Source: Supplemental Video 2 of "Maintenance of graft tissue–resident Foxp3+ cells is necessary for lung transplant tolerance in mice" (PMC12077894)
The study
The authors transplant BALB/c lungs into B6 mice given costimulatory blockade, then at least 30 days later retransplant these tolerant grafts into a second, non-immunosuppressed mouse. This lets them tell Foxp3+ (regulatory T) cells already living in the graft from those arriving from the new host.

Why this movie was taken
To view both populations together in a living graft. The first recipient was B6 Foxp3-GFP, so graft-resident Foxp3+ cells are green; the second was B6 Foxp3-RFP, so newly arrived recipient Foxp3+ cells are red. Intravital two-photon microscopy, 3 days after retransplantation. Blue is not explained for this movie; in another figure of the paper blue is collagen (second-harmonic signal). The methods give z-sections 2 µm apart, through a volume about 40 µm deep. The printed clock runs from 0 to about 20 min 11 s. Scale bar 20 µm. Circles were drawn by the authors to mark places of interest and stay fixed.

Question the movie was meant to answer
How do the green and red cells behave and where do they lie relative to each other in the graft over time?

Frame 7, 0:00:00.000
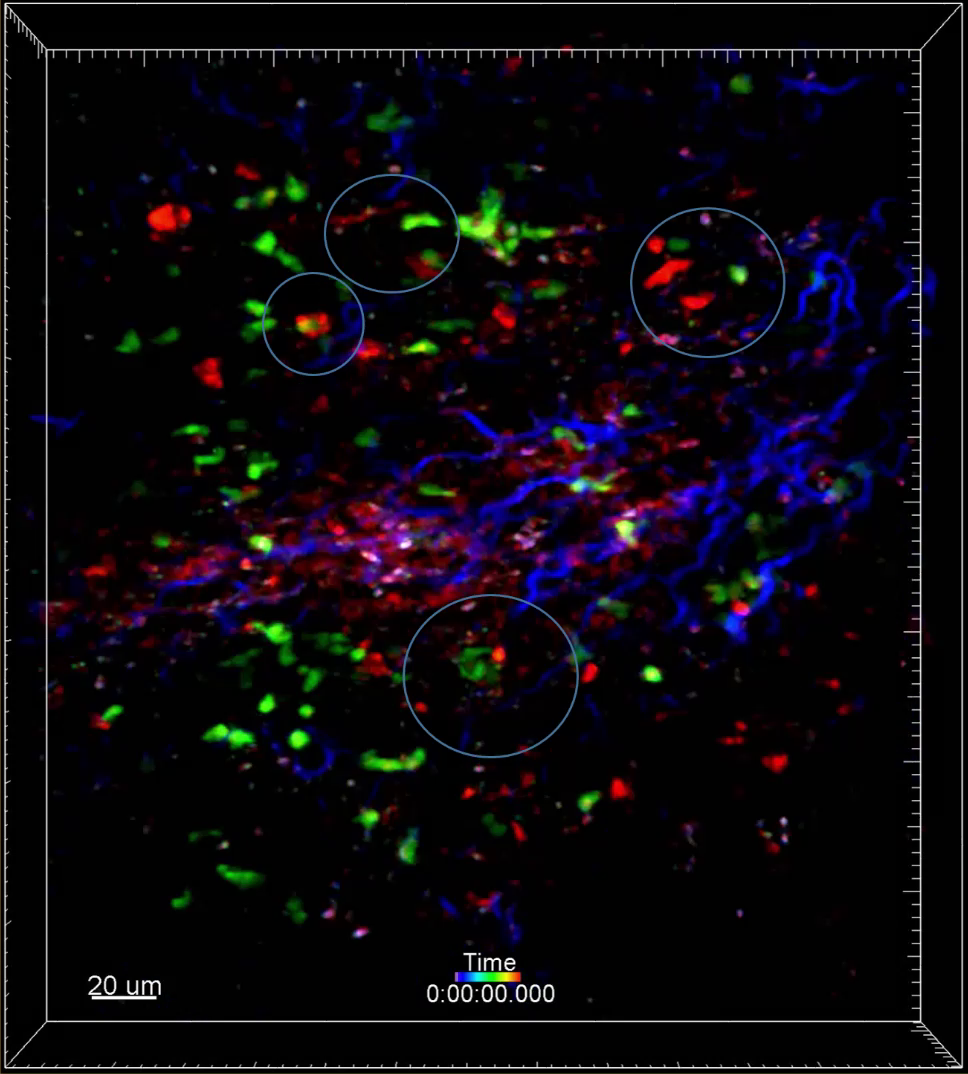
This is a living, tolerant lung allograft three days after it was moved into a second, non-immunosuppressed host, and two generations of regulatory T cells already share its tissue. Foxp3 drives the suppressive programme of these cells, so Foxp3-GFP marks those that settled in the graft during its first residence, and Foxp3-RFP marks those that have since arrived from the new host's blood. In earlier tolerant mouse lung grafts, Foxp3+ cells gathered in bronchus-associated lymphoid tissue, often close to CD11c+ antigen-presenting cells (PMC11835794). Elsewhere, regulatory T cells restrain dendritic cells and effector T cells through contact (CTLA-4), and consume IL-2 or release inhibitory cytokines. The movie asks whether residents and newcomers occupy the same niches and meet there.

Compact GFP+ and RFP+ bodies, mostly about 5–10 µm long and so lymphocyte-sized, lie intermingled on both sides of a band of wavy fibres, probably collagen around an airway or vessel. Residents persist in loose clusters, while recipient cells have left the circulation or are still inside vessels, which are not labelled. Several cells are elongated, as crawling T cells often are, but movement cannot be judged yet. In the circled areas some residents and newcomers sit side by side or overlap; across about 40 µm of depth, that may be contact or superposition. The dim speckle along the fibres is probably partly autofluorescence, not all Foxp3+ cells.

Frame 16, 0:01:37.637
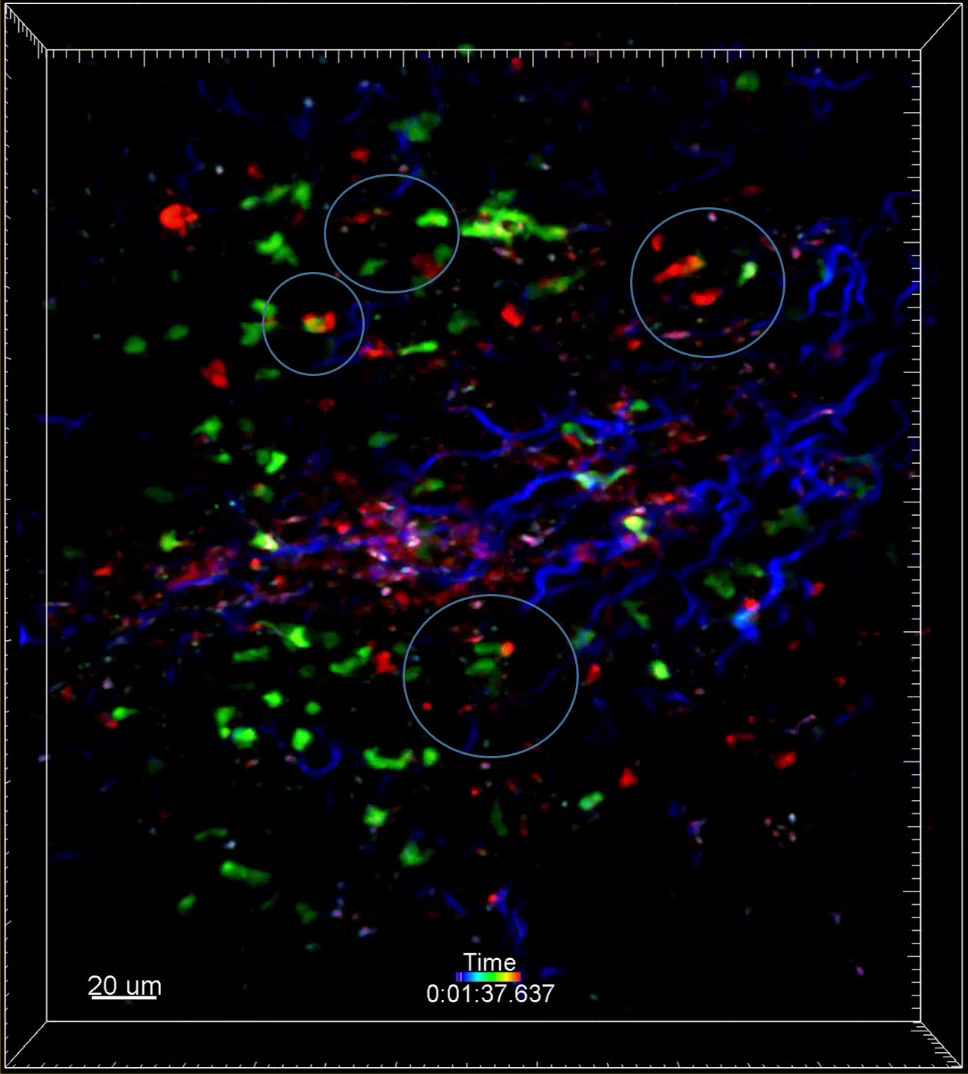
Most regulatory T cells of both origins hold their places while reshaping their edges, so over these 98 seconds they look more like cells probing a local niche than cells travelling through it. Fibres and cells shift together by about 2–3 µm, which is tissue movement, probably from breathing or heartbeat; beyond that, few cells are displaced by even a cell's length. The large GFP+ cluster draws in its upward projection and spreads lengthwise, as expected of actin-driven protrusion and retraction.

The dim RFP signal along the fibre band falls by almost a third, while well-defined newcomers stay bright. The band is probably starting to slip out of the imaged depth, perhaps with some bleaching, so this is not evidence of newcomers leaving.

Residents and newcomers also stay close. The overlapping pair in the smallest circle remains together, making a chance passing less likely, and in the lowest circle a GFP+ cell changes shape beside its RFP+ neighbour. In the rightmost circle, a dim resident beside an elongated newcomer comes to overlap its tip, probably a new contact, though depth could mimic this. Whether they signal or merely share a niche is not shown.

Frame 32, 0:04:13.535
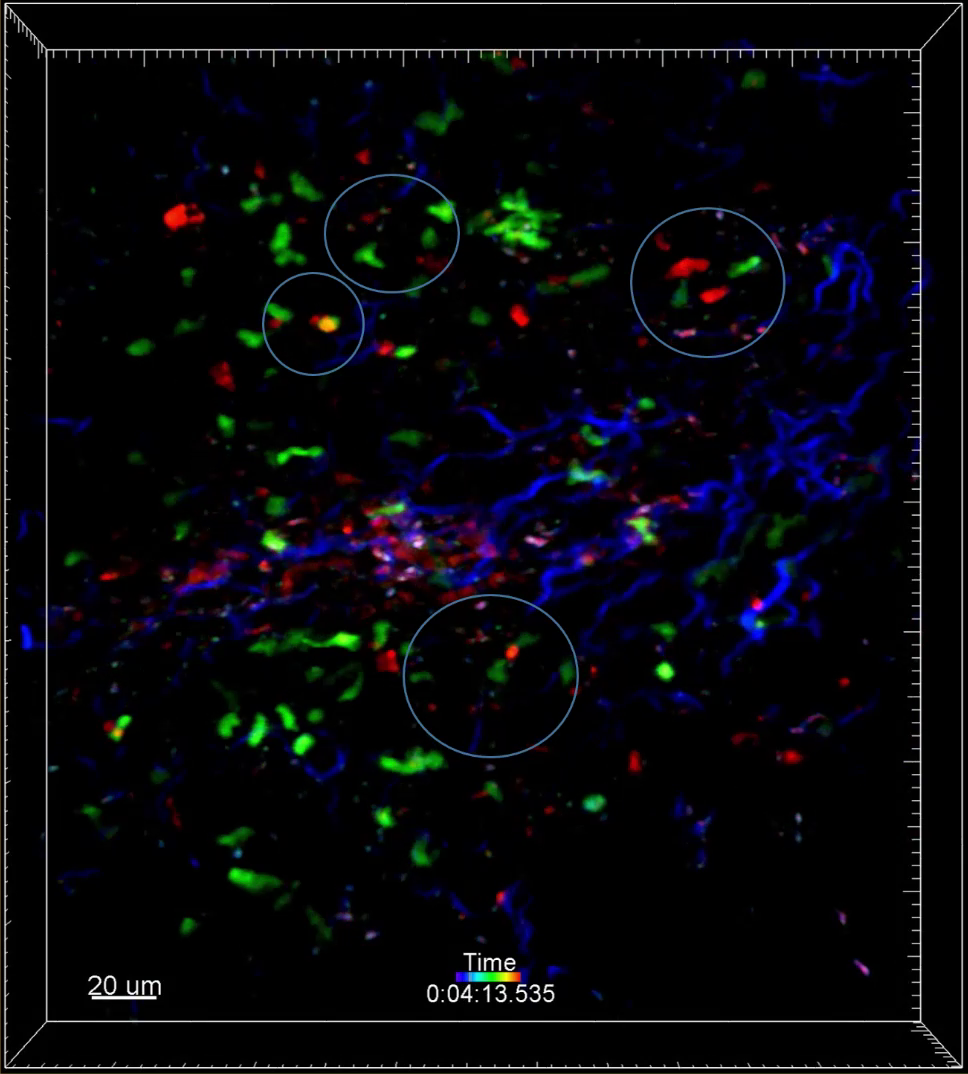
Over these 156 seconds many residents are crawling, while the brighter, compact newcomers mostly stay put: once tissue drift is removed, tracked residents end a median of about 3 µm from where they began, and newcomers about 1 µm. This revises the earlier view that both populations simply hold their places. One GFP+ cell travels about 16 µm into the fibre-rich patch, roughly 6 µm/min, a pace within the range known for T cells in tissue. The newcomers may be held by adhesion or antigen-presenting cells, though neither is labelled.

Residents therefore seem to supply much of the movement in these encounters. In the smallest circle, GFP signal passes from one side of the RFP+ partner to the other without separation, supporting a lasting association. Just outside it, an elongated resident shortens and closes up against a newcomer. In the rightmost circle, the dim resident can be followed along the elongated newcomer, from its tip to its far flank, until it emerges beneath by about 3:30. Their overlap lasts roughly two minutes, as if the resident crawled over or under the newcomer and moved on.

Diffuse RFP signal in the fibre band keeps weakening, and the collagen signal weakens too. Collagen's second-harmonic signal resists bleaching (PMC13623537), so a slow depth change fits better than newcomers leaving.

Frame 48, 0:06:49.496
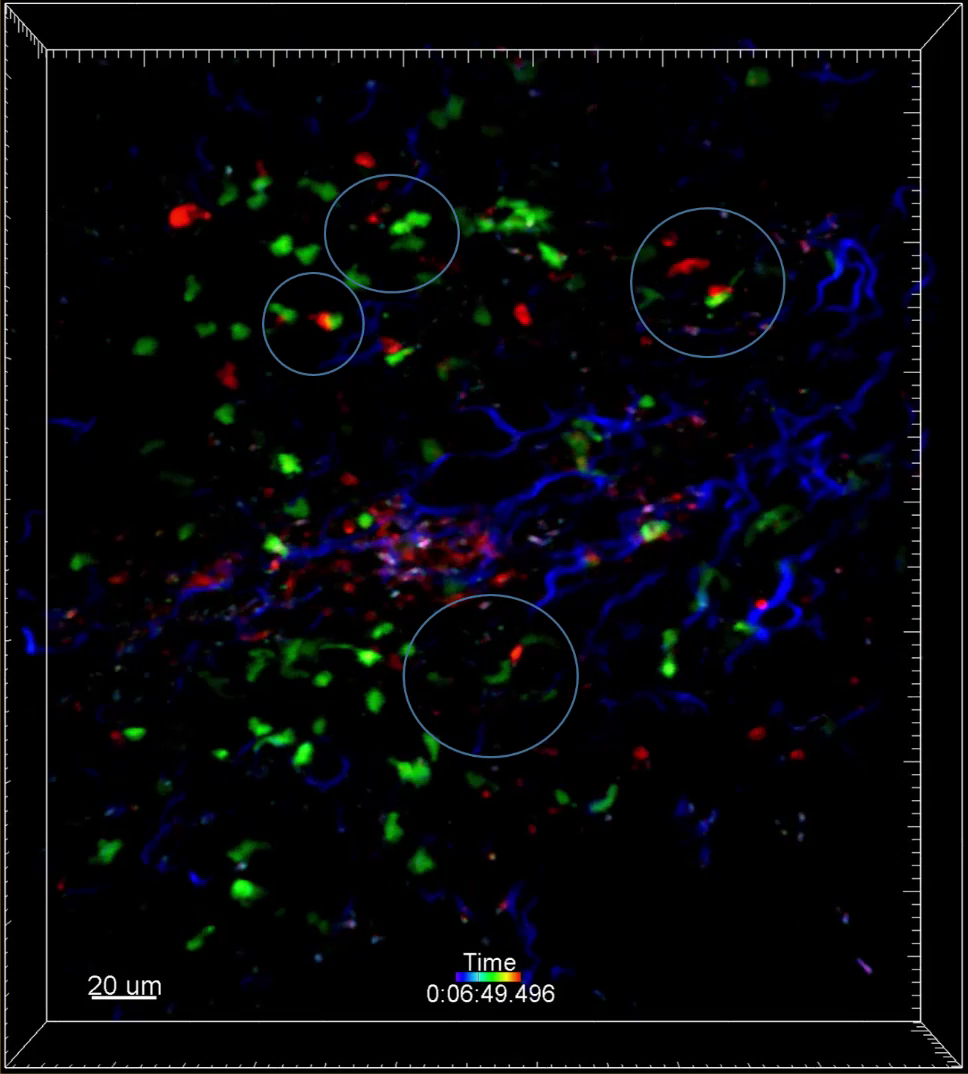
Residents keep doing most of the searching, and one movement now ends at a newcomer. In the rightmost circle, a GFP+ cell stretches into a thin, curved body and then pulls itself about 14 µm, between 5 and 6 µm/min, onto the lower RFP+ cell. Its bulk now overlaps that nearly stationary cell while a fine tail trails behind, as when a T cell's front protrudes and its rear retracts last. Newcomers could attract residents, but both might equally be following the same chemokine, antigen-presenting cell or tissue path.

Newcomers can also reach out without travelling. The bright RFP+ cell at the upper left keeps its place but draws its edge into a narrow process on the side facing nearby residents.

The smallest circle's pair remains together, now offset side by side, and the pair just outside it also persists, its resident reshaping against the newcomer. In the lowest circle, a resident elongates up to its RFP+ neighbour. Far to the left, however, an overlapping pair pulls apart into neighbouring cells. Regulatory T cells of both origins thus share small neighbourhoods with mixed contact lifetimes, though depth overlap could mimic some contacts and suppression itself is not reported.

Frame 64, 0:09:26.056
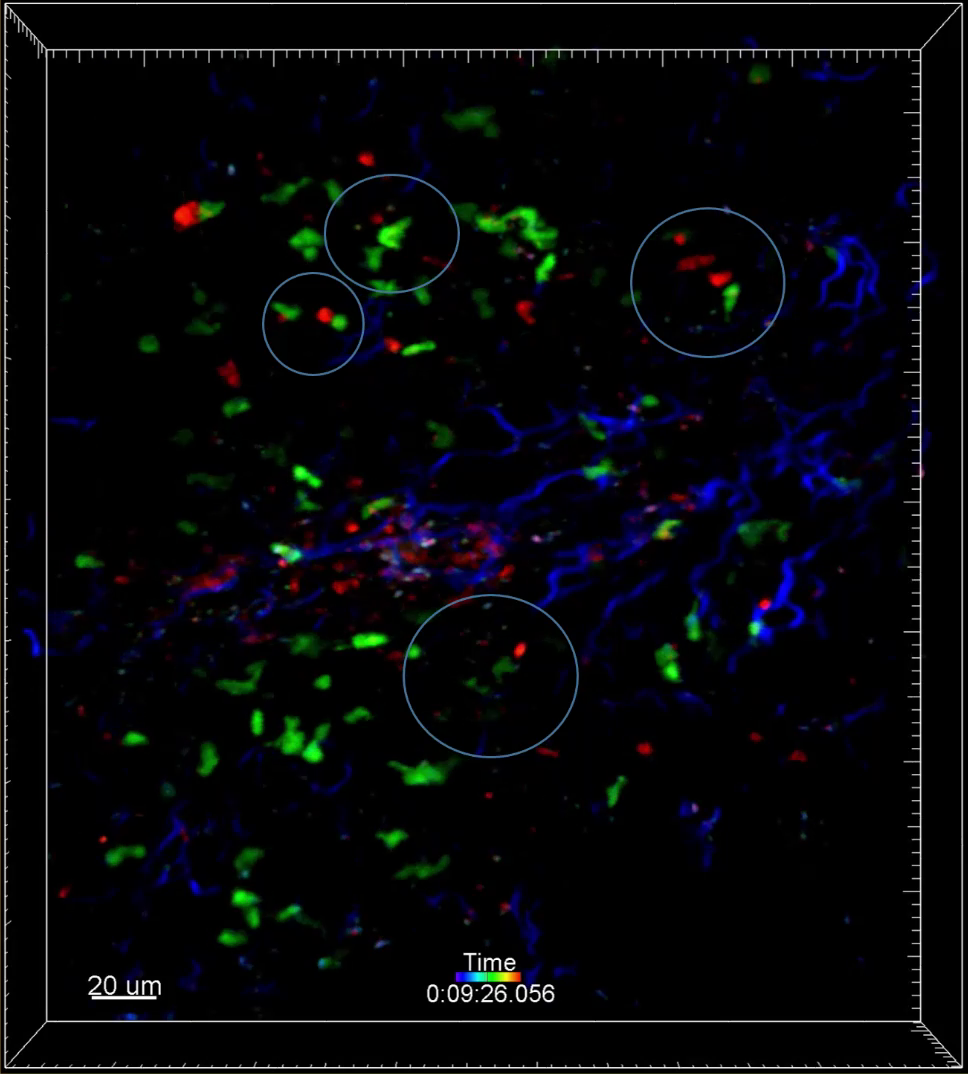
Residents now loosen several contacts while staying close by, so the encounters look like repeated touching within a shared neighbourhood rather than fixed binding. In the rightmost circle, the GFP+ cell that had pulled itself onto a newcomer keeps overlapping it for roughly a minute, then stretches away and ends alongside. Its arrival was therefore not a lasting stop. The smallest circle's resident rounds up beside its RFP+ partner with little overlap left, though the two have been neighbours for over nine minutes. Just outside it, a resident elongates and shifts about 6 µm away, while the lowest circle's resident draws back from its newcomer.

Elsewhere, both partners contribute to a probable new contact. The bright newcomer at the upper left still holds out its narrow process, and a resident stretches until it meets the tip by about 8:27, then spreads over the newcomer's flank by 9:26. The process could help the newcomer sense its neighbours, though it may simply be a crawling cell's protrusion.

The newcomers barely travel, so resident crawling both makes and breaks most of these meetings. Shared chemokine or antigen-presenting cells could hold both populations locally without strong adhesion between them; the movie labels neither, and changes in depth could mimic some separations.

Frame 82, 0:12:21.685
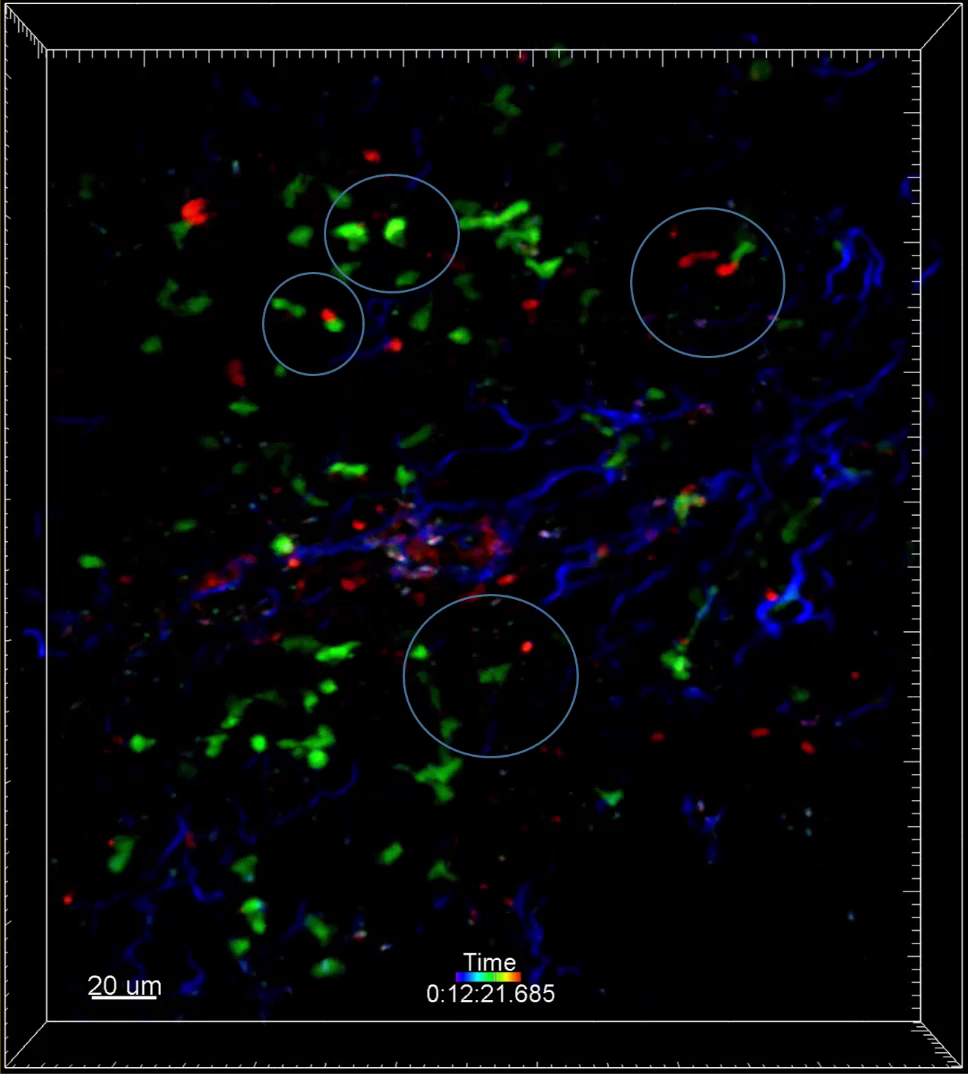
Residents now work round newcomers and touch them again, which supports repeated contact within a shared niche. In the rightmost circle, the GFP+ cell that had slid alongside its RFP+ neighbour overlaps it again within about a minute, then works from one flank to another, roughly a third of the way round. It ends stretched out with one end still against the newcomer, having shifted about 13 µm while the newcomer moved only about 2 µm. At the upper left, a resident slides across the bright newcomer, overlapping it for several minutes, and comes out on another side. In the smallest circle, the resident slips partly under its partner and overlap returns, so last interval's loosening was not a departure.

Other pairings end: just outside that circle, the resident crawls on until it lies roughly 20 µm from its newcomer, and the lowest circle's pair stays apart. This range fits weak, renewable adhesion, or residents patrolling around a shared, unlabelled antigen-presenting cell. Within the fibre band, a GFP+ cell moves roughly 8 µm and overlaps small RFP+ spots, which could be newcomers, fragments or autofluorescence.

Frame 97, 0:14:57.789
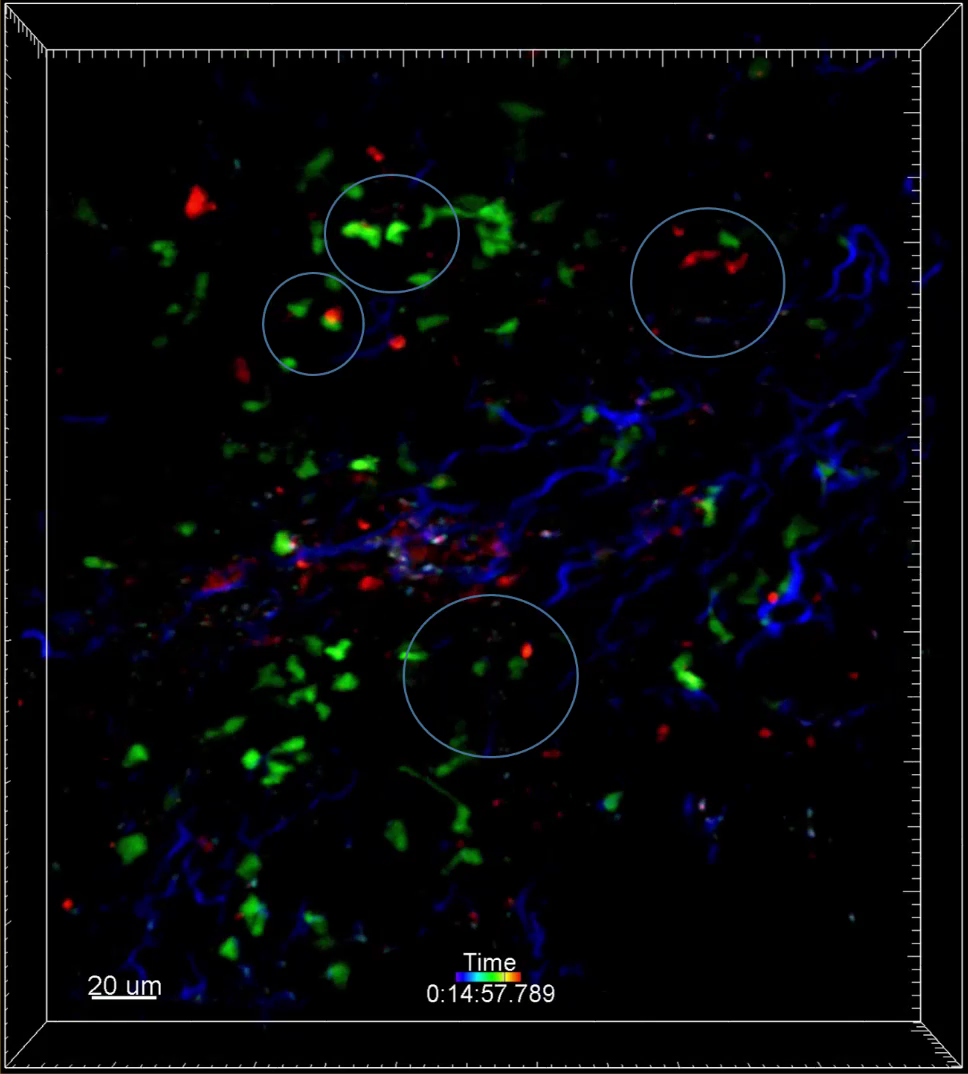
Residents continue to visit and leave newcomers that barely move, but one pair has stayed together, so contact lifetimes clearly differ. In the smallest circle, the GFP+ cell slides further under its RFP+ partner until about two fifths of the newcomer is overlapped. After almost 15 minutes as neighbours, a chance crossing is unlikely, and local adhesion or a shared antigen-presenting cell could hold them there. In the rightmost circle, the resident keeps touching its newcomer until about 13:40, then draws back and shortens. The newcomer then changes shape itself, sending a short arm toward the resident by the end, when their centres lie about 7 µm apart, so retreat by one cell need not end the exchange. The bright upper-left newcomer loses its resident too.

In the lowest circle, the elongated resident's signal resolves into two bodies, one just beneath the newcomer, so that neighbourhood was not abandoned; this could be two cells, or one stretched too thin to see between its ends. Within the fibres, a GFP+ cell overlaps RFP+ spots for over a minute, then crawls roughly 7 µm onward and mostly loses the overlap, arguing against material carried inside it.

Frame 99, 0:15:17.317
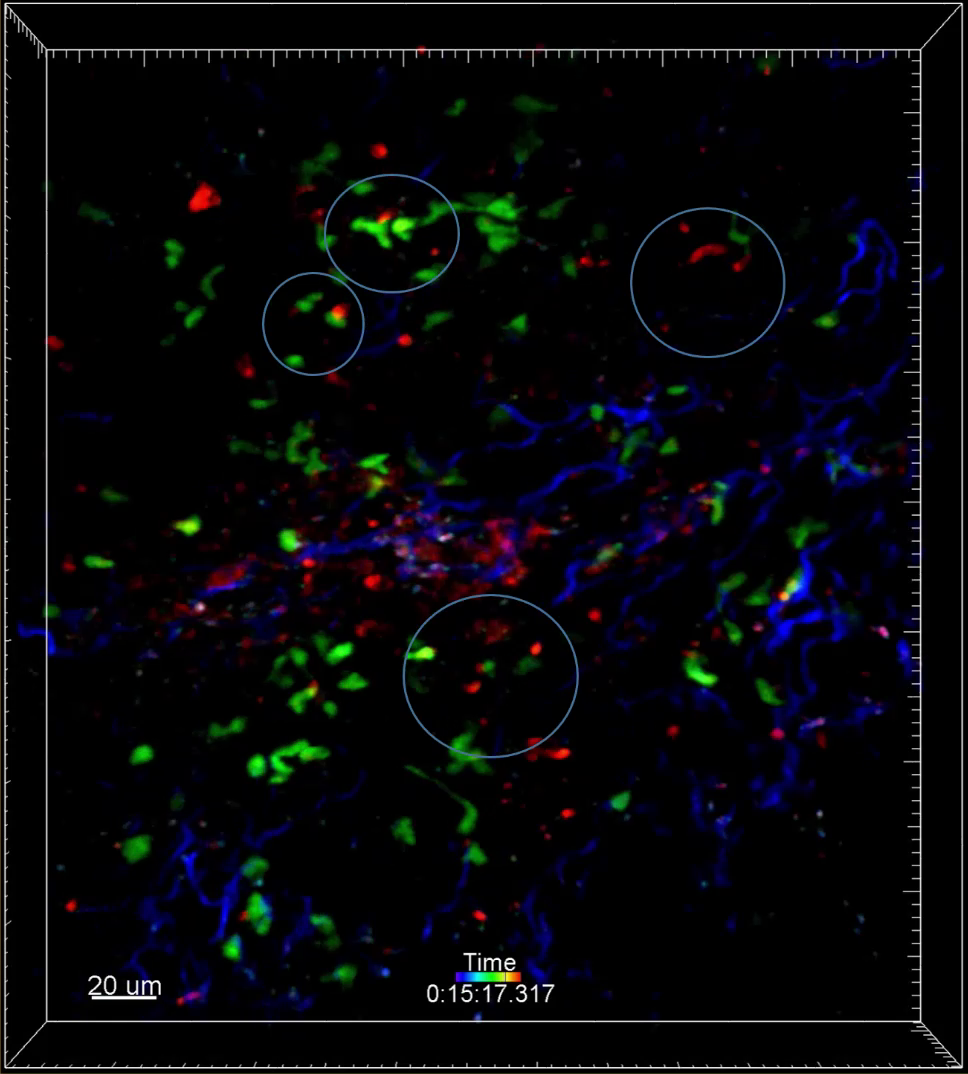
The graft probably did not gain a wave of regulatory T cells in these 20 seconds; a different depth of tissue has come into view. RFP+ bodies appear at many sites at once, but so do GFP+ residents and collagen-like fibres, especially at lower right, where the fibre signal doubles, while the field slides about 2–3 µm sideways. At the roughly 5–6 µm/min seen earlier, a crawling cell would cover about 2 µm. Breathing or tissue drift fits better than recruitment from blood, though a few newcomers arriving by flow cannot be excluded.

The newly visible layer holds more newcomers beside residents: one adjoins the left resident in the lowest circle, one overlaps the resident cluster in the upper-left circle, and a GFP+ cell along the right-hand fibres now overlaps an RFP+ body. These are neighbours, not demonstrated new contacts. In the rightmost circle, a thin GFP+ strand now runs from the withdrawn resident to the newcomer's arm, so the two may still touch through fine processes. The smallest circle's pair stays overlapped through the shift, strengthening the case for real proximity. Earlier apparent separations, including those within the fibres and in the rightmost circle, deserve more caution.

